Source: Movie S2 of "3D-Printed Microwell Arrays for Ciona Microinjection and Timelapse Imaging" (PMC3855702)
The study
The authors design 3D-printed molds, made in green resin, that carry a grid of egg-sized posts. Floated posts-down on melted 1% agarose in a 35 mm coverslip-bottomed dish, a mold casts wells each sized for one egg. They test the wells for holding dechorionated ascidian (Ciona) eggs during microinjection and for timelapse imaging.

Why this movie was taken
To show the device in use, with eggs being loaded into the array and then microinjected with a fluorescent dye. It includes a view of the whole dish with the round green mold and views through a microscope. The mold appears to be the round second design (posts 150 µm wide, 100 µm high, 75 µm apart); the caption does not say. Eggs are about 140 µm across. The methods describe a glass needle filled with Alexa 568 dextran (red), which marks where injected solution has gone, and a pneumatic injector. Usually unfertilized eggs are injected; the stage here is not stated. Some grid positions are deliberately omitted as index marks. No clock, frame interval or scale bar is given.

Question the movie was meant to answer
How do eggs behave in the agarose wells during loading and when a needle is introduced, used to inject and withdrawn?

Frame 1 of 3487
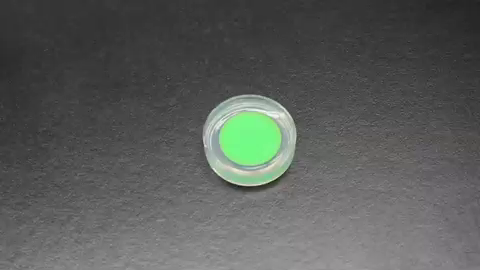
The system under study is the Ciona egg, a single cell about 140 µm across that normally develops inside a chorion carrying follicle cells outside and test cells within. Dechorionation strips these layers, leaving only the plasma membrane and its underlying actin-rich cortex to hold the yolky cytoplasm together. From other ascidian work, such naked eggs are known to be fragile, to stick to untreated glass or plastic, and to roll away from a needle. Agarose offers a soft, hydrated, non-adhesive surface, and a well only slightly wider than the egg should brace it from the side without squeezing it much. The experiment will test whether that support suffices as a needle dents the cortex, pierces the membrane, delivers dextran and withdraws. Dextran is too large to cross an intact membrane, so signal kept inside an egg would indicate delivery and resealing, while spreading outside would suggest a leak or a miss.

For now no egg is in view and no biology has begun. The round mold lies inside the dish, probably posts-down on agarose that is forming the wells, though at this scale neither posts nor wells can be resolved, nor whether the gel has set.

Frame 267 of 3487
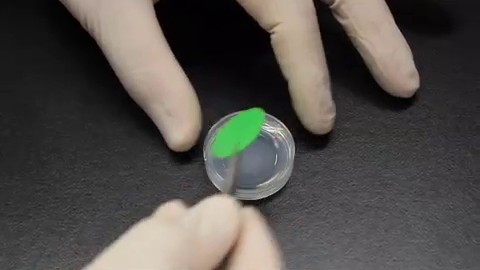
The agarose has set into a self-supporting gel, which answers the question left open at the start. Forceps work at the mold's rim, then lift and tilt it away, while a hazy, translucent layer stays behind in the dish. As agarose cools, its sugar chains are known to pair into helices that bundle into a water-filled mesh, stiff enough to keep a cast shape yet soft beside glass. Salts and oxygen should diffuse through that mesh, so an egg could exchange with its medium even where it touches the wall.

If this is the second mold design, each well should be about 100 µm deep, leaving the top of a 140 µm egg above the gel, braced around its lower part but open to the needle. Individual wells cannot be resolved at this scale, so whether their walls survived demolding is unknown. No eggs are visible yet, so nothing here tests how they behave.

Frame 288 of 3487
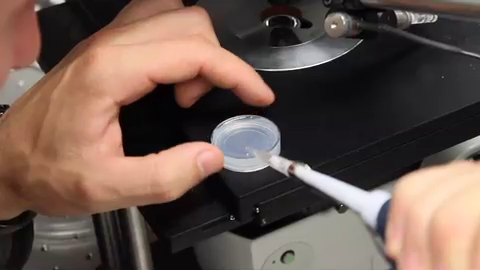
The naked eggs are probably entering the system now. The bare agarose cast stays in place as the mold is carried off, and after a cut a dish with a similar hazy layer sits beside the microscope stage opening, with a pipette tip lowered into it. At this scale eggs cannot be seen, so the pipette could be delivering eggs or only seawater. Before eggs arrive, the gel would need seawater salts matching the egg's interior, because a hypotonic layer would swell an unprotected cell; any such soak falls outside the footage.

This transfer is probably a risky step for the egg. Without a chorion, shear in the tip acts directly on membrane and cortex, and contact with an air–water surface can burst the cell. Once released, the yolky egg should sink gently, being slightly denser than seawater, so gravity could carry it to the wells, though gentle flow may be needed to nudge it in.

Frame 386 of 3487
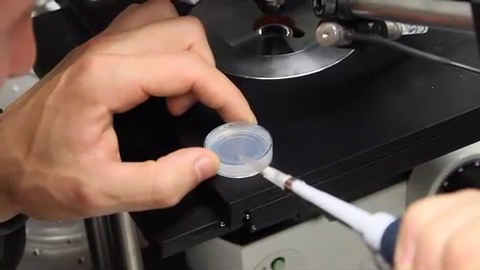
No egg response can be read yet: individual eggs remain below what this view resolves, and the agarose layer stays seated while the pipette tip works near its edge. Fingers now grip the dish from both sides, and it seems to tip slightly toward the pipette, so liquid would pool at the tip. That fits drawing off seawater as well as adding it, which makes my earlier reading of egg delivery less secure. A small dark patch appears on the gel beside the tip and stays there; a batch of pigmented eggs could look like this, but so could the tip's own shadow or reflection.

Either direction of flow would matter to naked eggs if they are present. Each egg sinks slowly because its density only slightly exceeds that of seawater, so even a weak current could carry it across the gel faster than it settles. Inside a well, the walls should shelter much of the cell from that flow, though an egg's exposed top could still feel drag. Slow pipetting from the side would probably let eggs settle without shearing the membrane, but only a microscope view can show whether they occupy wells intact.

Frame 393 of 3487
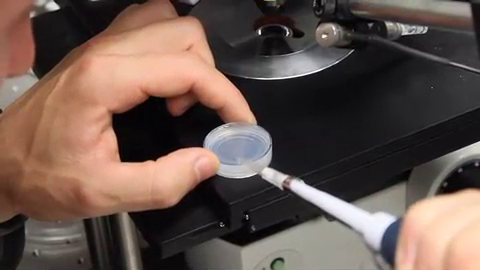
The eggs, if any are in the dish yet, show no readable response over these few frames. The agarose layer keeps its place and hazy look while the pipette tip stays near its edge and the hand-held dish barely shifts, so the gel is neither sliding nor visibly tearing under this handling. That matters to a naked egg because a gel that lifted or slid would probably carry the wells, and any egg in them, out of position before a needle arrived.

Neither the direction of flow nor the depth of seawater over the gel can be made out, so egg delivery and fluid removal both remain possible. Holding the tip at the edge would suit either one, since it would probably keep the strongest shear away from the wells.

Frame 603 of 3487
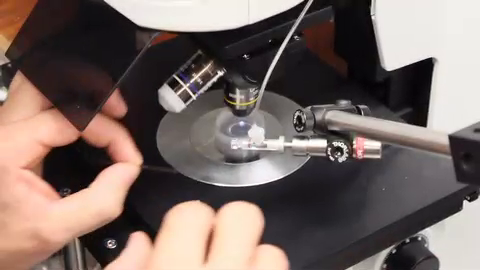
The preparation moves from filling to injection, though no egg can be resolved, so nothing yet shows how the eggs respond. The dish with its agarose now sits under the lens, after a stretch in which a hand rested over it and hid what was done. After a cut, the injector's holder and pressure tubing are already in place beside it, and fingers bring in a thin, straight rod, probably the glass needle about to be mounted. Loading may have happened behind the hand or between shots, or may still be to come.

The needle will test the cortex. An egg's membrane and actin layer yield before they break, so a blunt tip would dent the egg and push it against the gel wall, whereas a fine tip concentrates force and pierces with little displacement. In sea urchin eggs, calcium entering from seawater triggers vesicles to fuse and patch such a wound within seconds [PMC9970828], so a small hole should favour survival. Pneumatic pressure sets the dose, and excess volume could rupture an egg with no chorion.

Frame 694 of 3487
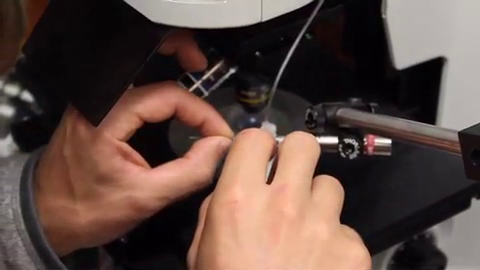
The eggs still cannot be seen, and no needle has reached them; what advances here is the route by which dextran will enter a cell. The thin rod is now more clearly the injection needle: one hand slides it gradually toward the holder steadied by the other, its free end pointing away. That end briefly looks tinted, perhaps by the dextran solution, but later looks pale, so whether it is filled remains uncertain.

The seal in the holder matters to the egg. If pressure leaked, seawater could probably creep into the tip, diluting the dextran and loading it with calcium. Seawater holds about 10 mM calcium, while resting egg cytoplasm keeps it below a micromolar. In ascidian eggs, a calcium rise is known to trigger activation, including cortical contraction and resumption of meiosis, so a backfilled needle might activate an unfertilized egg artificially. Dextran itself should be largely inert and spread through the cytoplasm by diffusion.

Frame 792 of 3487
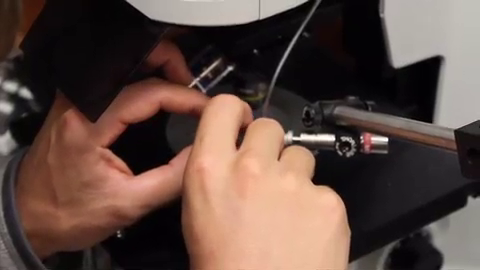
No egg is visible and none has been touched, so the biology is still waiting. The needle now stays in the holder by itself: the fingers let go and its thin shaft keeps pointing outward, then both hands close around the junction and stay there almost still, probably tightening the collar, though they hide the action itself.

A firm grip would matter to the egg because the membrane has to seal around the glass while the tip is inside. If the shaft wobbled, it would probably widen a small puncture into a tear that vesicle patching could not close, and the gel wall, by stopping the egg from moving with the needle, could make that sideways strain worse.

If the eggs are unfertilized, this delay should cost little: ascidian eggs are known to rest in metaphase of the first meiotic division until a calcium rise releases them. Fertilized eggs would keep moving toward cleavage.

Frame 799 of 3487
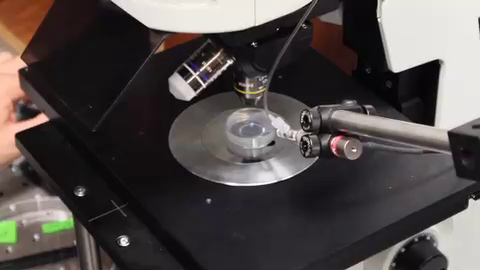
The eggs, if loaded, are now within reach of the needle, but none can be seen and no puncture can be claimed. After the view jumps, the hands have left the holder, which points at the open dish from the side. The glass shaft and tip are too fine to follow, so the needle may still be above the seawater. A circular boundary in the dish probably marks the cast agarose or the rim of the coverslip opening, while the wells remain unresolved.

This side-on approach would determine how an egg is loaded. A slanting needle should push the cell sideways as well as down, so the far wall and floor of the well would have to push back until the cortex gives way. If the egg's top stands above the gel, as the well depth suggests, the tip could reach it without cutting agarose; too low an approach could clog the tip with gel.

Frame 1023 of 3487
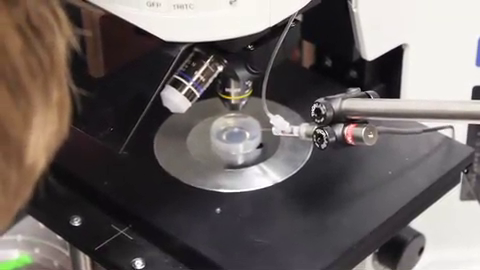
The eggs still give no readable response, and no puncture can be claimed: the dish and its gel stay on the stage while the needle holder waits beside them. The holder's apparent shift comes mostly with the camera's change of viewpoint, so it is not evidence of an advance toward a cell. From the new angle a faint, thin line, probably the glass shaft, runs from the holder to the dish's rim at a shallow slope, but its tip cannot be followed. If that slope is real, the needle would push an egg more sideways than down, making the well wall its main support.

The operator now leans in, probably to look for the eggs or tip. The microscope carries a TRITC label, and such a filter set could detect Alexa 568, so dextran in the cytoplasm could be told from yolk's weaker background glow.

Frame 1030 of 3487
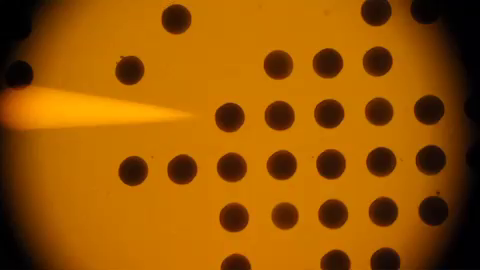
The naked eggs are now visible and loaded, which settles the earlier doubt about delivery: single cells sit intact at regular intervals, one per occupied position. Each spans about 0.6 of the grid spacing, or roughly 135 µm if that spacing is 225 µm, which fits Ciona eggs in the second mold design. They look dark because yolk scatters and absorbs the transmitted light, while the agarose is nearly invisible, so gaps could be empty wells or omitted index posts. Round outlines without furrows suggest the cortex holds tension evenly after pipetting and that none is cleaving, though this does not show whether they are fertilized. Two eggs look paler and slightly smaller, perhaps from natural variation in yolk.

The needle's bright shaft is probably filled with fluorescent dextran. Its soft-edged tip points at the nearest egg but stops short, perhaps above it; no egg is dented and no dye plume is visible.

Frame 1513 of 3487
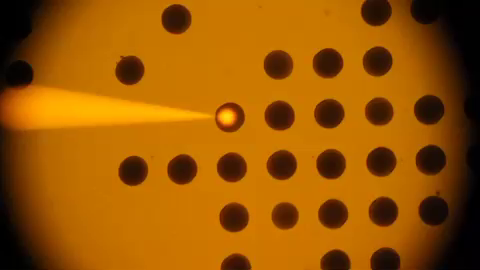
The egg nearest the needle has now been injected, and the dextran is spreading through its cytoplasm. The tip reached the egg's edge, moved in toward the centre and paused there without visible release. A compact, bright bolus then appeared at the tip, spanning about a third of the egg's width, and it broadened to a little over half as the needle drew back to the margin. That softening edge fits diffusion through crowded, yolky cytoplasm, perhaps helped by the push of injection, though glow probably exaggerates the bolus's size.

The egg stayed round and in place while the tip was inside, its outline shifting by less than about 2 µm on the assumed 225 µm grid, so the well probably supplied the counterforce while the fine tip broke the cortex. Signal remains inside as the tip leaves and no plume appears, which argues against a miss above the egg and suggests the membrane is sealing, although the tip still lies close to the puncture. Neighbouring eggs were undisturbed, and none shows activation or cleavage.

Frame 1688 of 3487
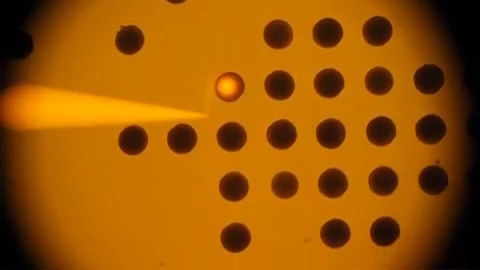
The injected egg keeps its dextran after the needle has fully left, which strengthens the case that its membrane resealed. The tip first lingers beside the egg and backs off slightly; then the whole array slides past the nearly stationary needle by a little over half a grid spacing, leaving the egg well clear. Its outline stays round, with no collapse or cytoplasmic bleb at the puncture. The bolus's edge softens and the formerly dark rim lightens, as expected if dextran is diffusing outward through yolky cytoplasm, though out-of-focus glow could add to this.

As the array moves, a faint streak of dextran grows from the needle tip, trailing in the direction the array has travelled. It starts at the tip and runs beside the egg without reaching back to the puncture, so the needle is probably seeping slightly into seawater that moves with the dish. A small leak from the wound just before the egg pulled away cannot be ruled out, but no clear plume leaves the egg itself.

All the eggs travel together and keep their spacing, so the wells hold naked cells against the drag of stage movement. The shift probably brings the next row toward the needle, but no second egg has been touched, and neighbours remain unlabelled.

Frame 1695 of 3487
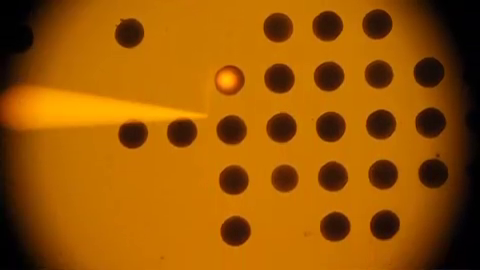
The eggs are being carried as a group toward the next injection, and none responds visibly. The array keeps sliding past the still needle, by about a seventh of a grid spacing here (roughly 30 µm if that spacing is 225 µm), as part of the same run of movement that has already drawn the injected egg clear. No egg lags or changes shape, so the wells carry these naked cells along without visibly straining the cortex.

The injected egg keeps its round outline and its dextran, whose bolus barely changes. That is expected, because a large polymer should spread only slightly across crowded cytoplasm in so short a time, and it again argues against a leaking wound. The faint streak of dextran still starts at the needle tip and not at the egg, which fits slow seepage from the glass.

The uninjected egg in the next row now lies closer to the level of the tip, but the tip remains short of its membrane. Two eggs behind it now slip partly under the shaft without being pushed aside, so the glass probably passes above them.

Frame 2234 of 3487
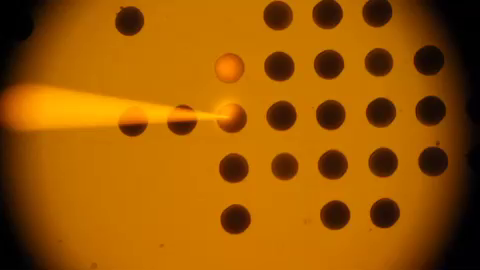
The second egg takes a bolus but may not be holding it, unlike the first. Stage movement overshoots slightly and is corrected to align this egg, then the needle reaches its margin and advances inward without shifting the cell or visibly deforming its outline, so the well again probably takes the push. A small, very bright dextran bolus appears just short of the centre, then widens about twice as fast as the first egg's did, mostly on the needle side. Later that bolus has gone: paler signal lies across part of the egg, and a haze extends past the margin facing the first egg into the seawater while the tip remains inside the outline.

Diffusion through cytoplasm would not carry dextran outside an intact membrane, so some has probably escaped. The fast spread also suits dye in thin fluid better than dye in yolky cytoplasm. The stretchy membrane may have folded inward around the tip, making a pocket that emptied; the puncture may have leaked around the glass; or the tip may have lain just above the cell. Glow from the needle may add to the haze.

In the first egg, dextran now spreads nearly evenly to the edge and stays inside, strengthening the case for resealing. Neighbours remain unlabelled and still, even beneath the shaft.

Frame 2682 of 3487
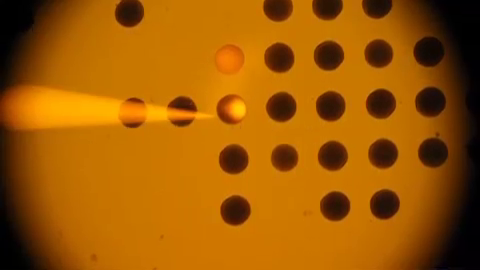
The second egg now takes and keeps a dextran bolus, so the earlier escape probably reflects a failed first delivery rather than an egg unable to reseal. Before this release, the paler signal over the egg fades as the haze outside builds, but it does not fall back to the level of unlabelled eggs, so part of the first dose may have entered the cell or stayed trapped in its well. The tip goes deeper, past the egg's centre, before a small, intense spot appears near the far side. The spot broadens to a little over half the egg's width, then stays inside as the needle draws back and fully leaves. The membrane probably stretched inward around the tip at first, so dextran entered a pocket still open to seawater; the deeper push may then have broken through it.

The earlier haze spreads toward the first egg and thins, with no fresh plume at the puncture, as expected of dextran dispersing in seawater. The bolus keeps a softer but distinct edge, consistent with slow diffusion through yolky cytoplasm.

The egg stays round and seated through deep penetration and withdrawal, and the array then moves slightly without disturbing it. The first egg remains evenly labelled, its neighbours unlabelled.

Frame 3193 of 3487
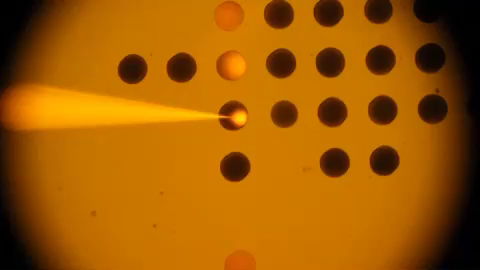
The third egg takes a dextran bolus on what looks like a single pass, with no escape into the seawater. After the array slides almost one row, the tip meets this egg's margin, enters and edges past the centre, waiting there without visible release. A compact bolus then appears beyond the centre and broadens and dims as the needle draws back. Releasing only at depth fits the idea that the stretchy membrane must be fully pierced before dextran reaches cytoplasm. The egg is pushed away from the needle by only about 2–3 µm on the assumed 225 µm grid and shows no visible dent, but the tip remains inside its margin, so resealing is not yet tested.

In the second egg, dextran has spread across most of the cell, still strongest on the far side, and the haze outside has largely cleared. That retention argues for a closed wound. The first egg stays evenly labelled.

Part of another evenly labelled egg enters view two rows beyond the last egg of this column. It was probably injected before this shot, and the smooth curve of its visible edge suggests that eggs can stay intact and hold dextran for longer.

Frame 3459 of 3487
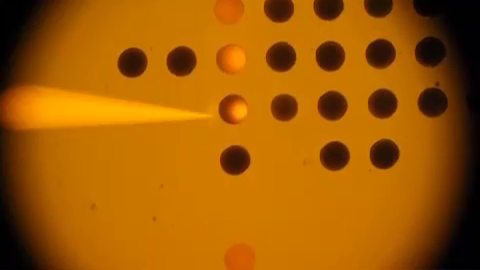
The third egg keeps its dextran as the needle leaves, which passes the resealing test left open last time. The tip slides back to the margin, clears the egg and waits just outside, while the bolus stays in the far half and its edge softens. No clear plume follows. As the array begins to move, a very faint streak forms at the needle tip, as it did after the first egg, so it is probably dye seeping from the glass, although a trace from the wound cannot be excluded. The membrane has probably closed over the puncture, and the egg stays round and seated as the array then takes a short step, about a seventh of a grid spacing, that begins to bring the next egg toward the tip.

The labelled column now reads as a time series: a far-side bolus in the third egg, a shallow gradient in the second, even signal in the first. That order fits slow diffusion through yolky cytoplasm. The evenly labelled eggs look dimmer, probably from smaller doses or dilution through the cell; the first egg also dims by a few percent while standing still, which could be bleaching or very slow loss. Uninjected neighbours remain unlabelled, and no egg shows cleavage or obvious cortical contraction.

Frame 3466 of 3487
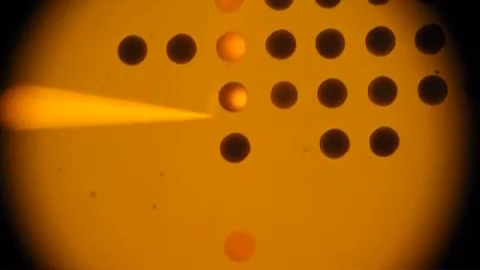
The eggs are still being carried toward the fourth injection, and none responds visibly. The array advances about another quarter of a grid spacing past the still needle, or roughly 55 µm on the assumed 225 µm grid. Labelled and unlabelled eggs move by the same amount without lagging or flattening, so a recently punctured cortex holds its shape under this motion as well as an untouched one.

The third egg keeps its dextran in the far half, with the side nearest the needle still dark. So little time has passed that a large polymer would not be expected to cross the yolky cytoplasm, and stage movement evidently does not stir it. A faint streak of dextran lengthens between the tip and the departing egg, but it stays in line with the tip and not with the puncture, so it probably comes from the needle. The egg's wound therefore still looks closed, though slow seepage from it could escape notice.

The next egg remains unlabelled and still lies more than half a spacing from the tip's level, so it has not been touched.

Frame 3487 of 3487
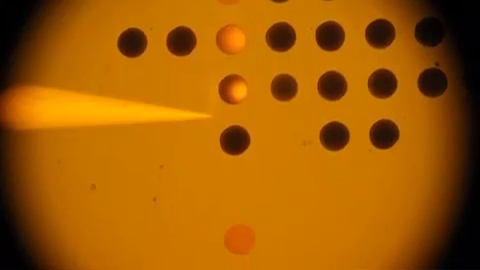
The movie ends with the fourth egg still approaching the needle, unlabelled and untouched. The array creeps forward by about a seventh of a grid spacing, more slowly and evenly than in the last two steps, leaving this egg about half a spacing short of the tip's level. Every egg keeps its place and round outline, so the wells still carry these naked cells without visible strain.

The third egg's dextran stays in its far half, as expected of slow diffusion over so short a time. The faint streak of dextran still hangs from the needle tip beside the egg, while no separate plume can be followed to its wound. The second egg stays labelled through most of its cytoplasm.

Overall, the three eggs followed here were pierced without leaving their wells and retained dextran after withdrawal, though the second needed a deeper second push. That supports bracing and short-term resealing. The clip cannot show whether injected eggs later activate or develop normally, and without unsupported eggs it cannot measure how much the wells helped.

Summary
A naked Ciona egg has only its membrane and actin-rich cortex to hold in its yolky cytoplasm, so an agarose well must brace it while a needle breaks through. No clock is given, so times are frame numbers. The mold is lifted off set agarose by 267, pipetting follows (288–393), and the needle is mounted by 792; eggs cannot be resolved in these views. At 1030, round, uncleaved eggs sit singly in a regular grid.

By 1513 the first egg has taken a dextran bolus, which it keeps after withdrawal (1688) and which is nearly even by 2234. The second egg seems to lose much of its first dose outside (2234), then takes and keeps one after deeper penetration (by 2682). The third is injected by 3193 and still holds a far-side bolus at 3487. Dextran probably spreads mainly by diffusion through crowded cytoplasm, while retention suggests that the membrane closes behind the glass. A faint streak left at the needle tip whenever the array moves on is probably seepage from the glass. Uninjected neighbours stay unlabelled, and a fourth egg awaits the needle.

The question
The movie answers this partly. Injection is shown clearly: the three eggs followed were entered without visible lasting dents, collapse or shifts of more than about 3 µm where this could be measured (1030–1513, 1695–2682, 2682–3459). All kept dextran after the needle left, though the second needed a deeper push. Eggs also kept their places while the array moved (1688–1695, 3459–3487). Rotation of such uniform eggs could not have been seen.

Loading is not shown at egg scale: single eggs in the grid at 1030 show the result, but not how they settled or how many were lost. Empty positions could be unfilled wells, index marks or the gaps between blocks of posts seen in the mold design of Movie S1. Without unsupported eggs, the wells' contribution is inferred. Later development is not tested here; Movie S3 shows arrayed embryos cleaving and reaching tailbud stages, but does not follow these injected eggs.

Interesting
1. The second egg's first bolus widened about twice as fast as the first egg's, then faded as haze built up outside (2234), while deeper release was retained (2682). The membrane may have folded around the tip, leaving dextran in a pocket open to seawater, or the tip may have lain just above the cell. Some signal stayed over the egg, so part of the dose may have entered. I am fairly sure that dye escaped, less sure why. Confocal imaging with a membrane dye could separate a pocket from a leaking puncture or a release above the egg.

2. Dextran forms a far-side bolus, then a gradient, then nearly even signal across successively injected eggs. This could reveal how yolk and cytoskeleton slow large molecules. The spreading is clear; diffusion as its main cause is likely, since injection flow may contribute. Timed confocal imaging with several dextran sizes and photobleaching could test this.

3. No injected egg shows obvious cortical contraction, although wounding could admit calcium. In another ascidian, the contraction pole that forms after fertilization takes about 14 minutes to rise and retract [PMC10866705], so this clip of unknown duration may be too short. Rapid closure might also keep the rise local, or the eggs' stage or this low-magnification view might hide a response. Confidence is low. Calcium indicators, polar body counts and fertilization after injection would test it.

